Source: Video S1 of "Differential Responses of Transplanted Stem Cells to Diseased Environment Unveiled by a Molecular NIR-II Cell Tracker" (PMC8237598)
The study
The authors label stem cells with CelTrac1000, a dye–albumin–Tat peptide complex emitting in the second near-infrared window (1,000-1,700 nm), and image them after transplantation into healthy mice and disease models.

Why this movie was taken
It belongs to the healthy-mouse part. Labelled mouse mesenchymal stem cells (MSCs; 1 million in the Results, 2 million in the Methods) were injected into the tail vein of a shaved, healthy C57BL/6 mouse. One whole-body view, 808 nm excitation; the only signal imaged is CelTrac1000 fluorescence, shown in false colour (apparently dark red low, yellow-white high). The matching still is described as 5 min after injection, 1,100 nm long-pass filter, 100 ms exposure; the Methods give 1,000 nm long-pass and 50 or 200 ms. Frame interval uncertain; no clock or scale bar in the frames seen. Small white specks, some outside the body, are not explained by the paper.

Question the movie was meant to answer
Where is the signal from injected cells in the body, and does its distribution change over time?

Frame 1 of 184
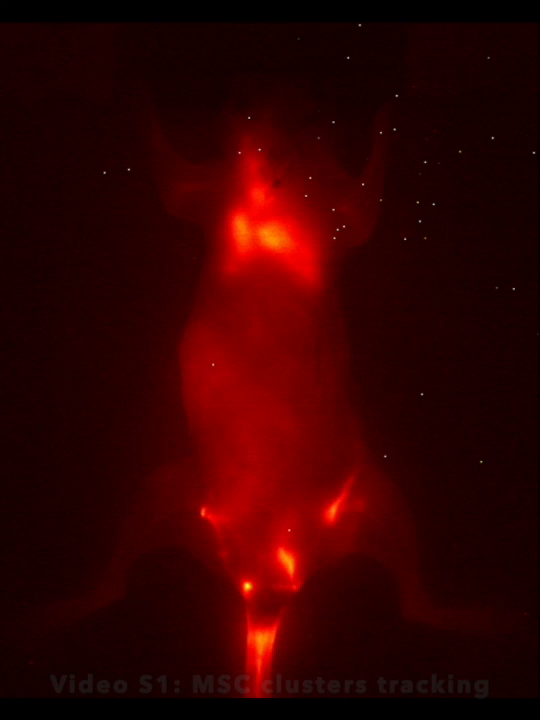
The system is a living mouse's venous circulation carrying CelTrac1000-labelled MSCs away from the tail vein. Blood from the tail normally drains through pelvic veins into the caudal vena cava, passes through the right heart and enters the lung capillaries before it can reach the arteries. Cultured MSCs are typically wider than those capillaries and adhere to endothelium, so in other studies most lodge in the lungs on first pass, and many later die or leave signal in the liver and spleen. The experiment asks where these cells go and whether they keep moving.

Here the chest already holds a large share of the signal, so part of the dose has probably reached the lungs. Two bright lobes end near the expected diaphragm, while the abdomen, including the liver region, is only diffusely bright. The tail base also glows strongly, probably from cells still in the vein or leaked at the injection site. Bright foci and streaks around the pelvis and groin could be cell clusters held in draining veins, but skin folds or surface label could look similar, and the neck signal is equally unassigned. The dye reports label, not viability, and specks lying outside the body cannot be counted as cells.

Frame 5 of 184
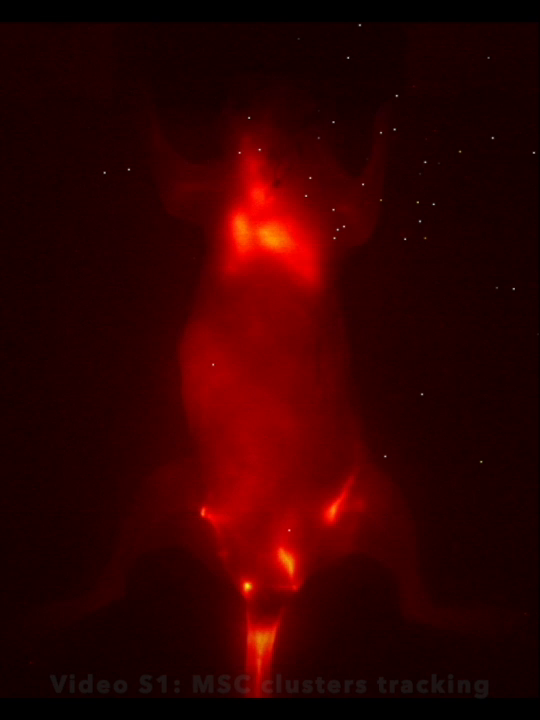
The mouse's label distribution cannot be judged as steady or changing here, because these frames appear to repeat a single exposure. The chest, the diffuse liver region and the groin and pelvic foci match exactly, down to their noise, so no living tissue has had time to breathe, beat or move label between them. The picture is compatible with cells already lodged in the lung capillaries, but a bolus still passing through the heart and lungs would look the same in one exposure.

The groin and pelvic foci are therefore equally open. They could be clusters held on a vessel wall, draining lymph nodes, or label in skin folds or on fur. The tail base dims slightly, but the dimming comes with the caption's shading over it, so it does not show cells leaving the vein. The white specks lie on and off the animal and cannot be counted as circulating cells.

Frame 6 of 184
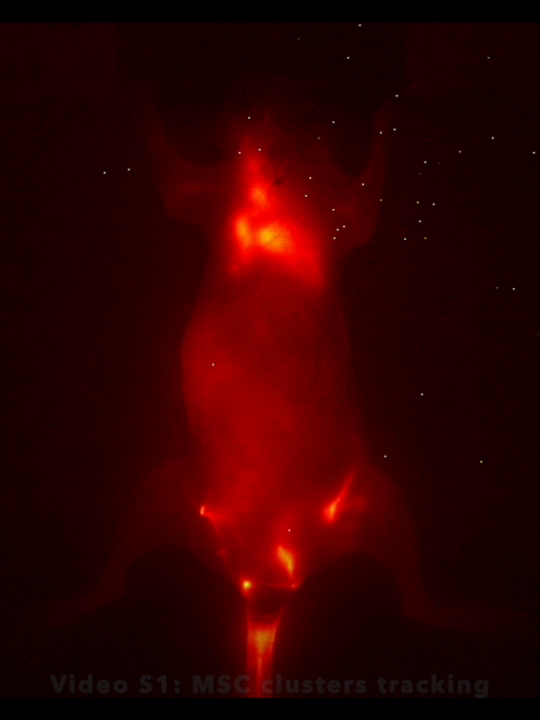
The mouse probably takes part of a breath here, and its tissues shift while the label stays in the same places. The groin and pelvic foci move together very slightly toward the head, keeping their spacing and shape, and the flank outline changes a little. That is what body motion would produce; cells travelling along veins would change position relative to one another. The foci therefore ride with the animal, but vessel-wall clusters and label in skin folds would both do so.

The patches in the chest and lower neck look crisper and somewhat brighter. Breathing changes lung volume and the tissue depth above the label, so this need not mean more MSCs have arrived, and one frame cannot settle it. The liver region still shows no gain. The white specks stay fixed while the body shifts beneath them, which strengthens the case that they are detector artefacts and not cells.

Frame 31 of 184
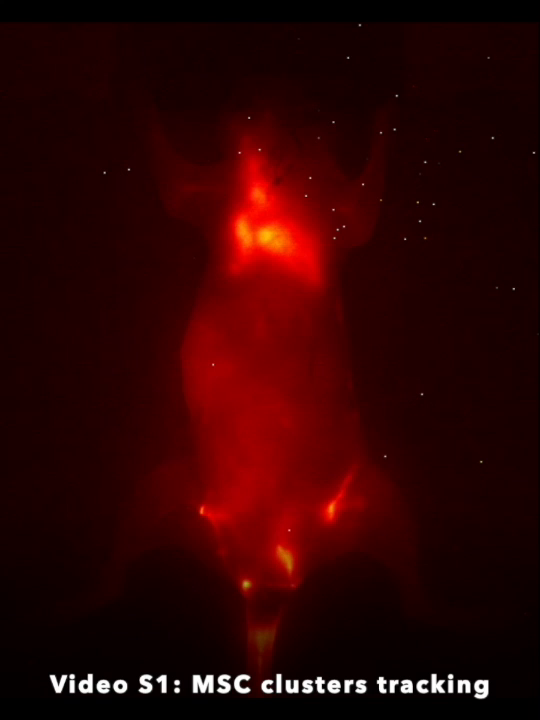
The mouse stays in the quiet phase after that breath, and its main label stores do not visibly redistribute. The lungs probably still hold the largest share: the paired chest lobes keep their outline and remain crisp, as expected while the chest is held still between breaths. The liver region still gains nothing, so there is no sign of cells or freed dye passing from the lungs to the liver.

Along one flank, ahead of the groin streak, one or two faint beads begin to stand out toward the end. They are barely stronger than the surrounding skin texture, so label may be entering a superficial channel there, but movement cannot yet be claimed.

The tail base seems to lose much of its signal, but this should not be read as cells draining from the vein. The hind feet and the empty background beside them darken too, as the caption and its shading fade in. The groin and pelvic foci keep their places, and tail intensity can no longer be compared with the opening frames.

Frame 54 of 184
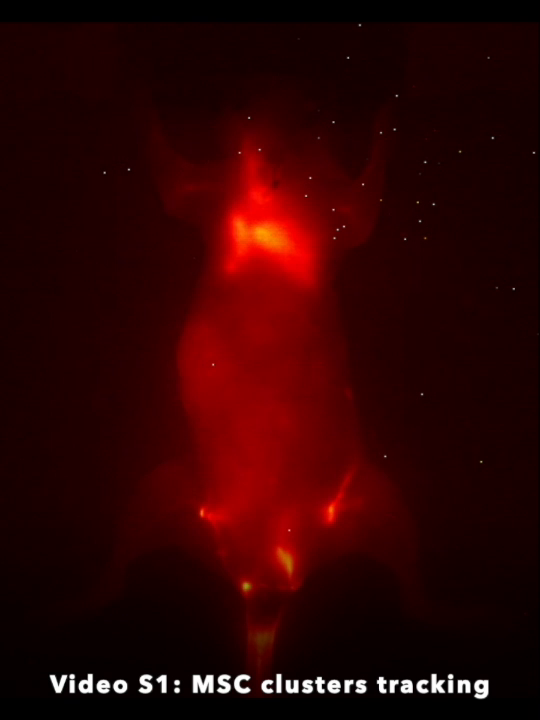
The mouse now moves label headward along one flank while its body rests between breaths. A faint spot ahead of the groin streak becomes distinct and advances steadily toward the forelimb, as the nearby groin focus drifts very slightly the other way, so the spot is moving relative to the tissue. A cell cluster in a slow superficial vein or dye-bearing lymph would both fit.

Near the end the mouse probably breathes in, after a long pause like those typical of anaesthetised mice. The flank bulges into a rounder curve, as it would when the diaphragm pushes the abdominal organs tailward, and the groin and pelvic foci shift slightly tailward. This reverses the movement at frame 6, which may therefore have been an exhalation. The flank spot keeps moving headward through it.

The chest lobes blur and the lower-neck patch dims. Lung expansion, motion or changed tissue depth would do this, so cells need not have left. The liver region gains no distinct focus.

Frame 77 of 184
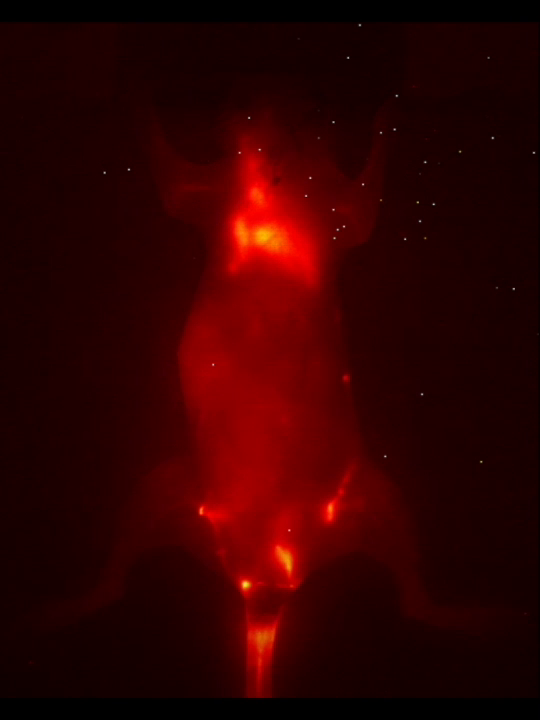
The mouse keeps carrying label headward along the flank, and more than one packet now travels there. The spot ahead of the groin streak brightens several-fold and advances steadily toward the forelimb. A fainter packet farther ahead moves the same way about one and a half times as fast. The groin and pelvic foci shift only slightly headward, as in exhalation, so both packets move relative to the body. The streak behind them looks more beaded, so all may lie along one superficial channel.

Successive packets at different speeds suit lymph. In mice a contractile collecting lymphatic runs under the flank skin from the inguinal to the axillary node (PMC4785392), so the paired groin foci could be inguinal nodes. Cell clusters in a slow vein remain possible: a superficial epigastric vein lies only about 200 micrometres from that lymphatic (PMC3565997), too close to separate here.

The chest lobes sharpen again without clear net gain, and the liver region stays diffuse. The tail and feet brighten as the caption fades, confirming that the tail's earlier dimming was overlay.

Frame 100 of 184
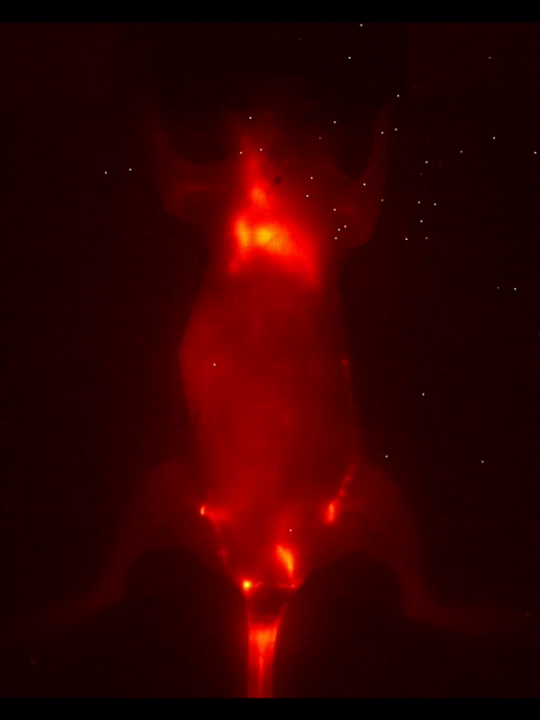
The mouse keeps moving label headward along the flank, in a packet that dims but stays compact. The spot advances further towards the forelimb, slowing by roughly a quarter, and loses about half its brightness without lengthening. A faint line and weaker beads now trail behind it, and the fainter packet ahead fades from view before reaching an identifiable node. The trunk outline and groin foci hold still relative to each other, so breathing cannot explain this travel. Dimming without spreading could mean that the channel curves deeper, or that some label is left behind in the trailing line.

The groin streak remains beaded, and a finer beaded line joins the opposite groin focus to the tail base. In other mice, collecting lymphatics look beaded because valves divide them into contractile segments, so lymphatic drainage of leaked label gains some support. A slow superficial vein remains possible, because neither pumping nor arrival at an axillary node is visible.

The chest stays stable and the liver region gains no focus, so the bulk of the label is not visibly redistributing.

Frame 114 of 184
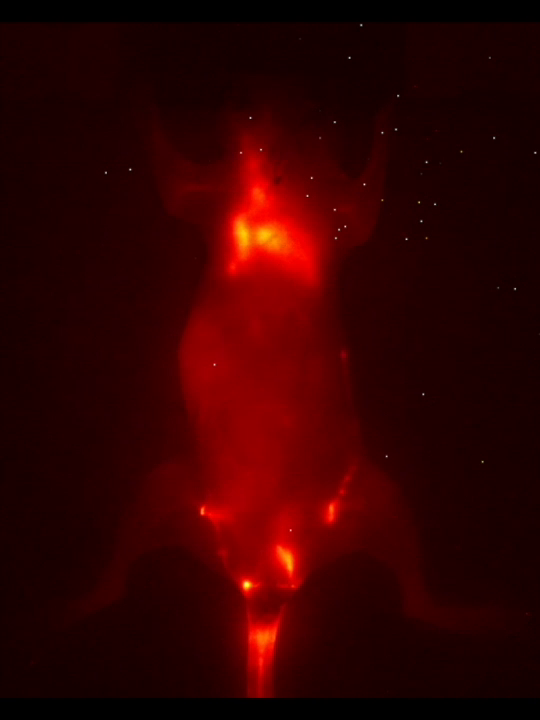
The mouse continues to carry label headward along the flank, past a breath that does not undo the movement. Partway through, the chest lobes blur and the groin foci dip slightly tailward, as in inhalation, then both recover. The groin foci end almost where they began, but the flank spot ends nearer the forelimb, so this is real transport. Between the previous visible breath, at frame 53, and this one, the packet covered roughly one-eighth of the way from groin to forelimb. The spot also brightens a little again, so its earlier dimming may have come from changing depth. Slow travel in a compact packet, with clearer beads in the groin streak behind it, suits lymph moving through valved segments, though a sluggish vein remains possible.

After the breath, the lung lobe opposite the travelling spot stays brighter for several frames. Changed inflation or tissue depth is likelier than new MSCs arriving, because the other lobe does not clearly gain. The liver region remains diffuse.

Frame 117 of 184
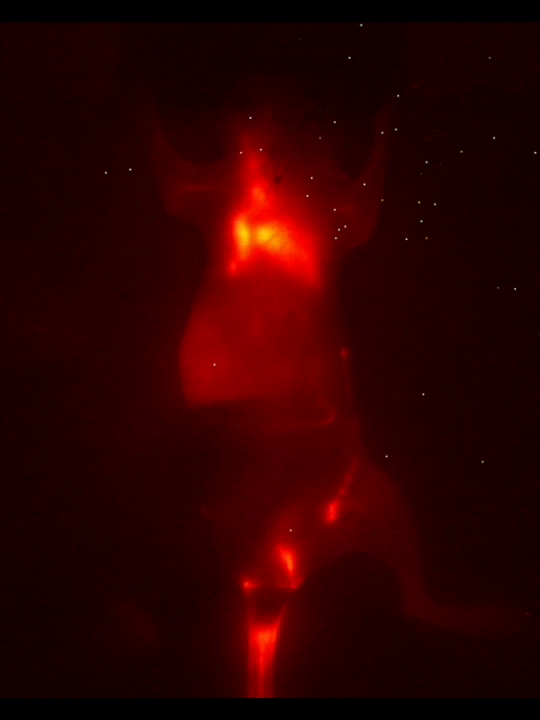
The mouse is not clearing label from its lower body here: something opaque, probably the experimenter's hand or finger, has come between its abdomen and the lamp or camera. The lower belly, one hind limb and the groin focus on that side all darken together behind a straight edge that cuts across the trunk, with a faint rounded, fingertip-like outline reaching toward the opposite flank. No vessel or organ has that boundary, and drainage would not empty skin, limb and node-like foci at once. The remaining pelvic and groin foci dim but hold their positions, so there is no clear sign yet that the tissue is being pushed.

Where the body stays exposed, the system is essentially unchanged. The lungs keep their label pattern, the liver region gains no focus, and the flank packet lies almost where it was, too short an interval to judge its travel. If the hand presses or rubs the tissue, later movement of label may be mechanically driven, and should not be taken as spontaneous drainage.

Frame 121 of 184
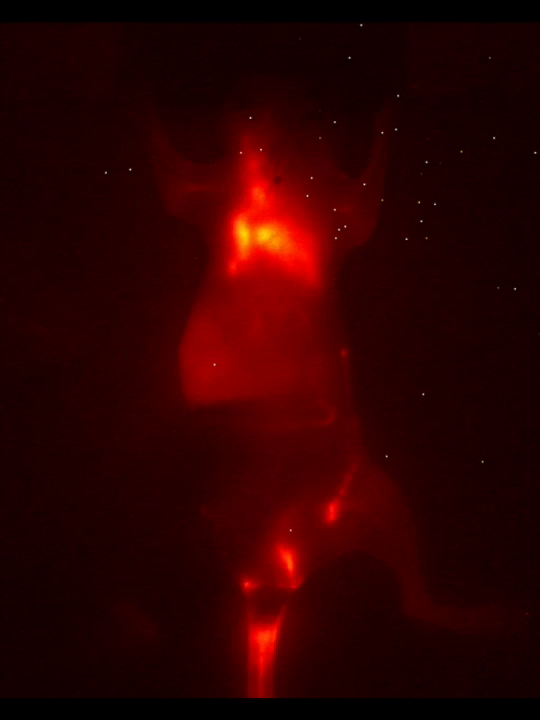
The mouse's label and tissues give no new information over these four frames, because they appear to repeat the exposure taken when the shadow arrived. The chest pattern, the flank packet, the beaded streak and the obstruction's edge all match exactly, which a breathing animal under a hand would not do across separate exposures. The pause is therefore no evidence that drainage has stopped, or that the object is being held still.

Within that one exposure, the groin focus and pelvic focus on the travelling packet's side remain sharp though dimmed inside the darkened region. This suggests that the object partly shades the excitation light there rather than covering them, so their dimming should not be read as loss of label. The lungs still hold the brightest label and the exposed liver region shows no focus.

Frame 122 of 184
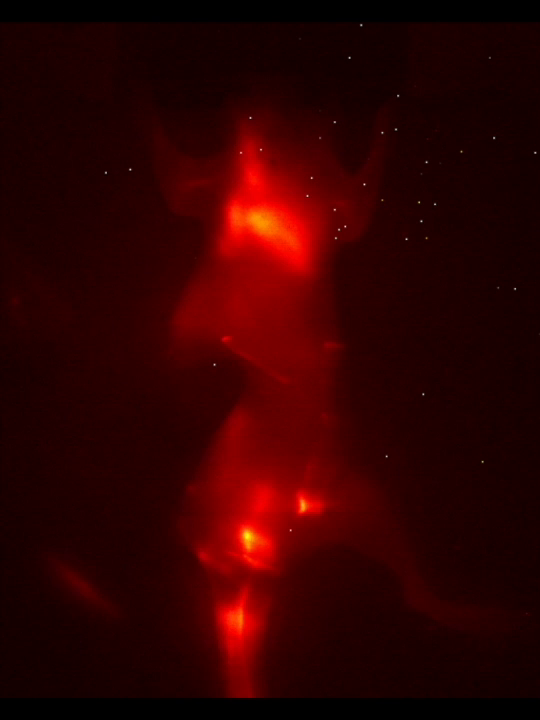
The experimenter now appears to be physically moving the mouse, so its tissues deform while the label goes with them. Within one exposure step, the waist indents sharply on one flank, the pelvis and tail base swing toward that side, and the groin and pelvic foci shift with them. This is too abrupt and too widely shared to be drainage. The detector specks stay fixed.

The foci survive the deformation, so the label is held in or on moving tissue. They spread from streaks into wedges, and the groin focus shows two maxima side by side, while the tail base and chest blur too. Motion during the exposure explains that shared smearing, so the wedges say little about whether the foci are nodes, vessels or surface label. The foci and lower belly brighten as the shadow shifts, supporting shading rather than label loss. A diffuse patch beside the pelvic focus may be deeper label turned into view.

The chest remains the largest bright region. The flank packet smears in the same way, and its travel from here cannot be called spontaneous.

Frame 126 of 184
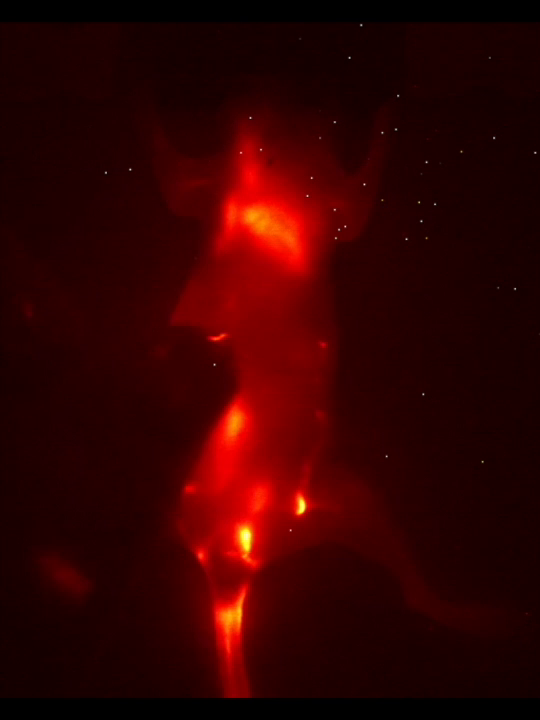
The experimenter probably still has hold of the mouse, and its lower body is caught sharply in a new posture, without evidence of label redistribution. The waist indentation is now a sharp notch and the tail base is narrow again, while the groin and pelvic foci are compact and brighter in nearly the same places, as the motion blur clears.

A new elongated glow appears along the flank between notch and hip. MSCs homing to an organ would be unlikely to fill such a patch in a single exposure step, and the tail base and foci brighten too. Rotated or compressed tissue, or renewed exposure to the lamp, could instead reveal label already present; which tissue holds it is unclear.

The opposite flank packet is again a compact spot close to its previous position, so handling has not visibly dispersed it or driven it far. The chest remains bright, and the exposed liver region still gains no distinct focus.

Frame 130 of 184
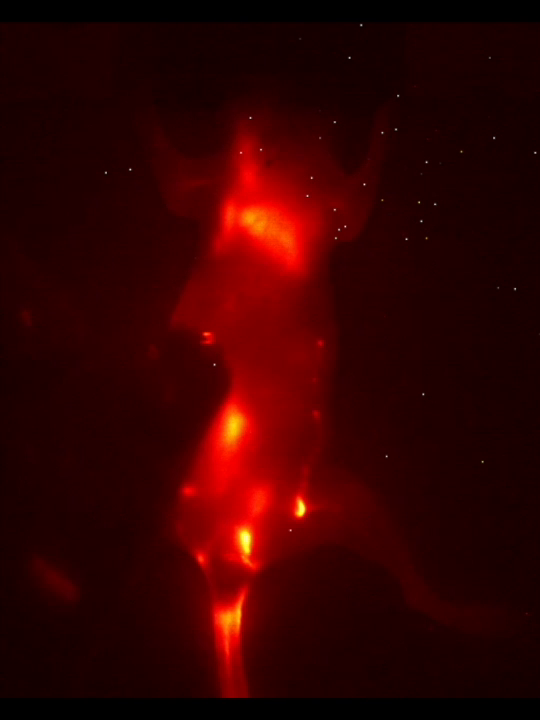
The experimenter is probably rolling the mouse's trunk a little further, exposing more of the label it already carries. In one exposure step the waist notch changes shape, and the far-flank packet and the bead behind it shift toward the midline at almost unchanged levels along the body, while the groin focus on that side barely moves. Trunk rotation would do this, while flow along the channel would carry the packet headward.

The beads between that packet and the groin focus become brighter and easier to tell apart. This supports my earlier proposal that both lie on one superficial channel and favours a valved collecting lymphatic carrying a train of packets, though a turned vein could also look interrupted.

The glow between notch and hip brightens into a compact core. Spleen or another abdominal organ brought nearer the surface is possible, but compressed tissue or stronger illumination would look similar, so MSC accumulation cannot be inferred. The chest stays bright, and the exposed liver region gains no distinct focus.

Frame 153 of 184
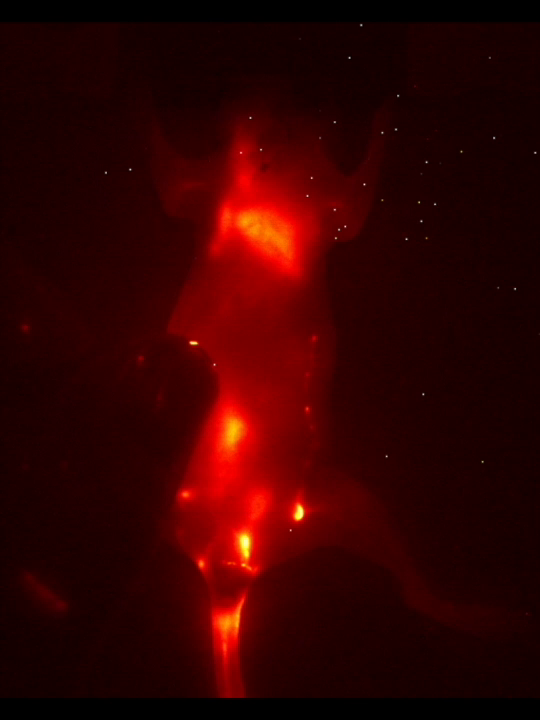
The mouse appears to be held with its flank pressed, and headward travel along its flank channel slows while the channel breaks into clearer beads. The smooth, rounded edge at the waist now looks like a fingertip, so the notch I attributed to posture is probably at least partly the finger indenting or covering the flank.

Early on, the trunk makes a small step: the flank beads shift toward the midline and the groin focus dips slightly tailward. Afterwards the following beads creep headward a little, but the leading packet advances at well under half its pace before handling and begins to dim, as the main bead behind it brightens. Pressure on the channel, stretched skin or weaker pumping could each explain this. The streak leaving the groin resolves into several beads, and the line across the tail base also becomes beaded, which supports valved lymphatics without proving pumping.

The glow between notch and hip keeps its form without lasting gain, arguing against continuing MSC accumulation there. The chest remains bright and the liver region gains no focus.

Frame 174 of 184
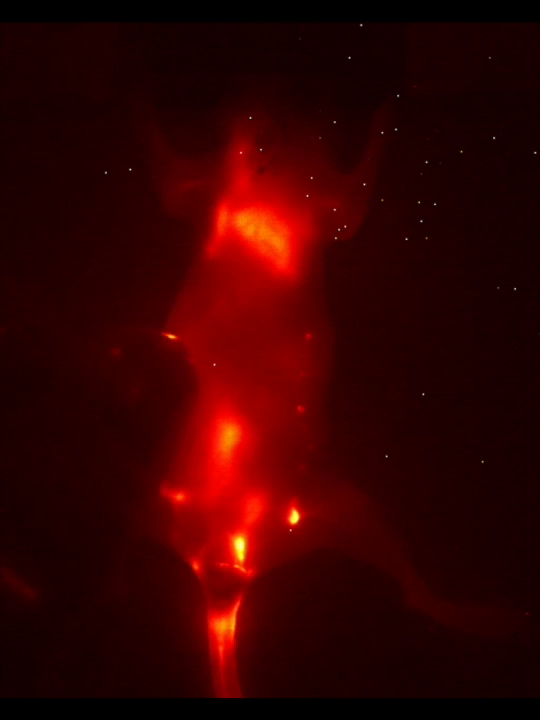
The mouse's lower body shifts toward the withdrawing finger, so its tissues are probably recoiling from pressure or being drawn along. Before that, the leading flank packet has effectively stalled and fades strongly, and the main bead behind it stops advancing too. The packet has not reached an identifiable axillary node. Pressure or altered posture may have halted flow, or skin movement may hide it; the gap to the groin focus lengthens only because that focus dips tailward.

Then the pelvic and groin foci, tail base and flank beads move sideways together, while the chest moves less. This is posture change, not MSC migration. As the finger clears the opposite hip, the focus there gains a short lateral streak, perhaps a similar channel turned into view.

The abdominal glow fades gradually, starting before the finger clearly retreats, while the pelvic and groin foci hold nearly steady. A general loss of lamp light is therefore unlikely; a change in tissue depth or pressure fits better, and cells leaving cannot be inferred. The lung region remains the largest bright area, and the liver region gains no focus.

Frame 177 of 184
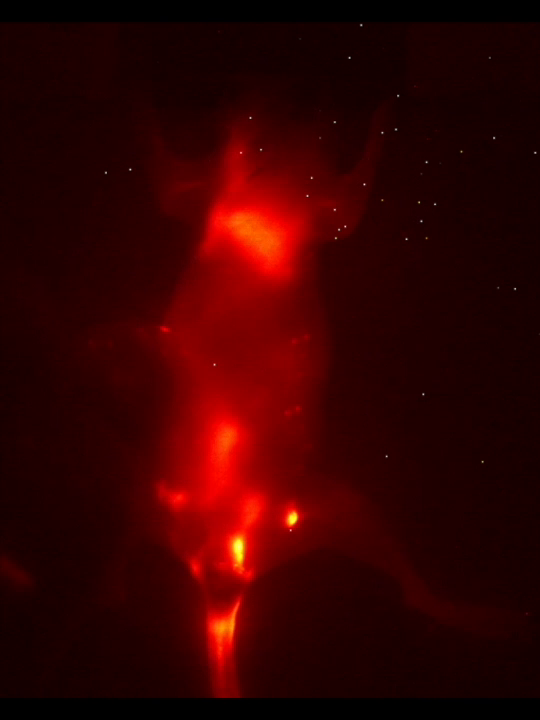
The mouse's trunk is rebounding as the finger releases the flank, so its tissues move while the label stays put within them. The dark rounded indentation at the waist largely fills in, and the chest and flank beads shift toward the finger's side, while the groin focus barely moves. Skin and body wall pulled or released at the waist would slide in this graded way.

Each flank bead now appears as a pair with the same spacing and tilt, and the opposite hip focus doubles similarly. Shared doubling points to two body positions captured in one frame, not beads dividing or new lymph packets entering the channel.

The bright sliver where the finger met the flank fades as contact eases, so it was probably label in compressed skin, or light caught at that edge. The chest lobes merge and dim through motion blur, so cell loss cannot be inferred. The abdominal glow dims by more than the groin and pelvic foci do, though it does not vanish. Pressure or posture therefore probably contributes to its brightness, while some label lies there without the full indentation. The liver region gains no focus.

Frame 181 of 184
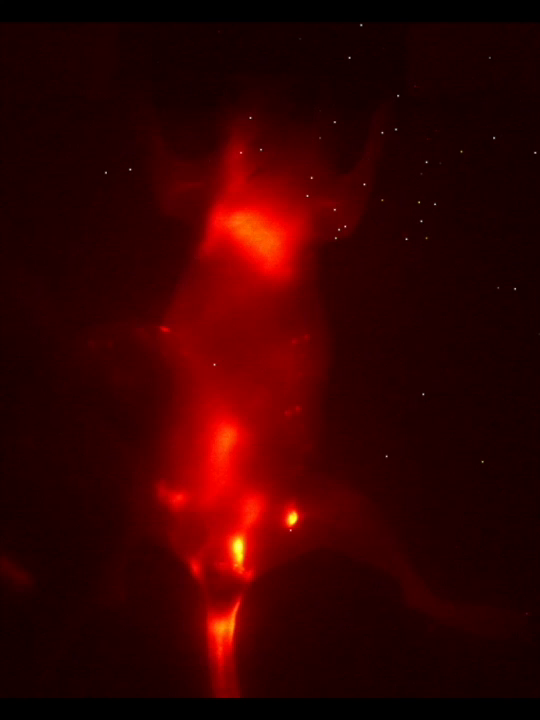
The mouse and its label give no new information over these frames, which appear to repeat the exposure taken during the rebound. The flank beads stay doubled with the same spacing and tilt, and the chest lobes stay merged in the same blur, although a trunk settling after release or breathing would alter both. The doubling is therefore one motion-blurred moment held on screen, not a lasting arrangement of bead pairs.

The lungs remain the largest bright region and the abdominal glow is still visible, with no focus in the liver region. The pause cannot show that drainage stopped, that the trunk came to rest, or that MSCs are stably lodged.

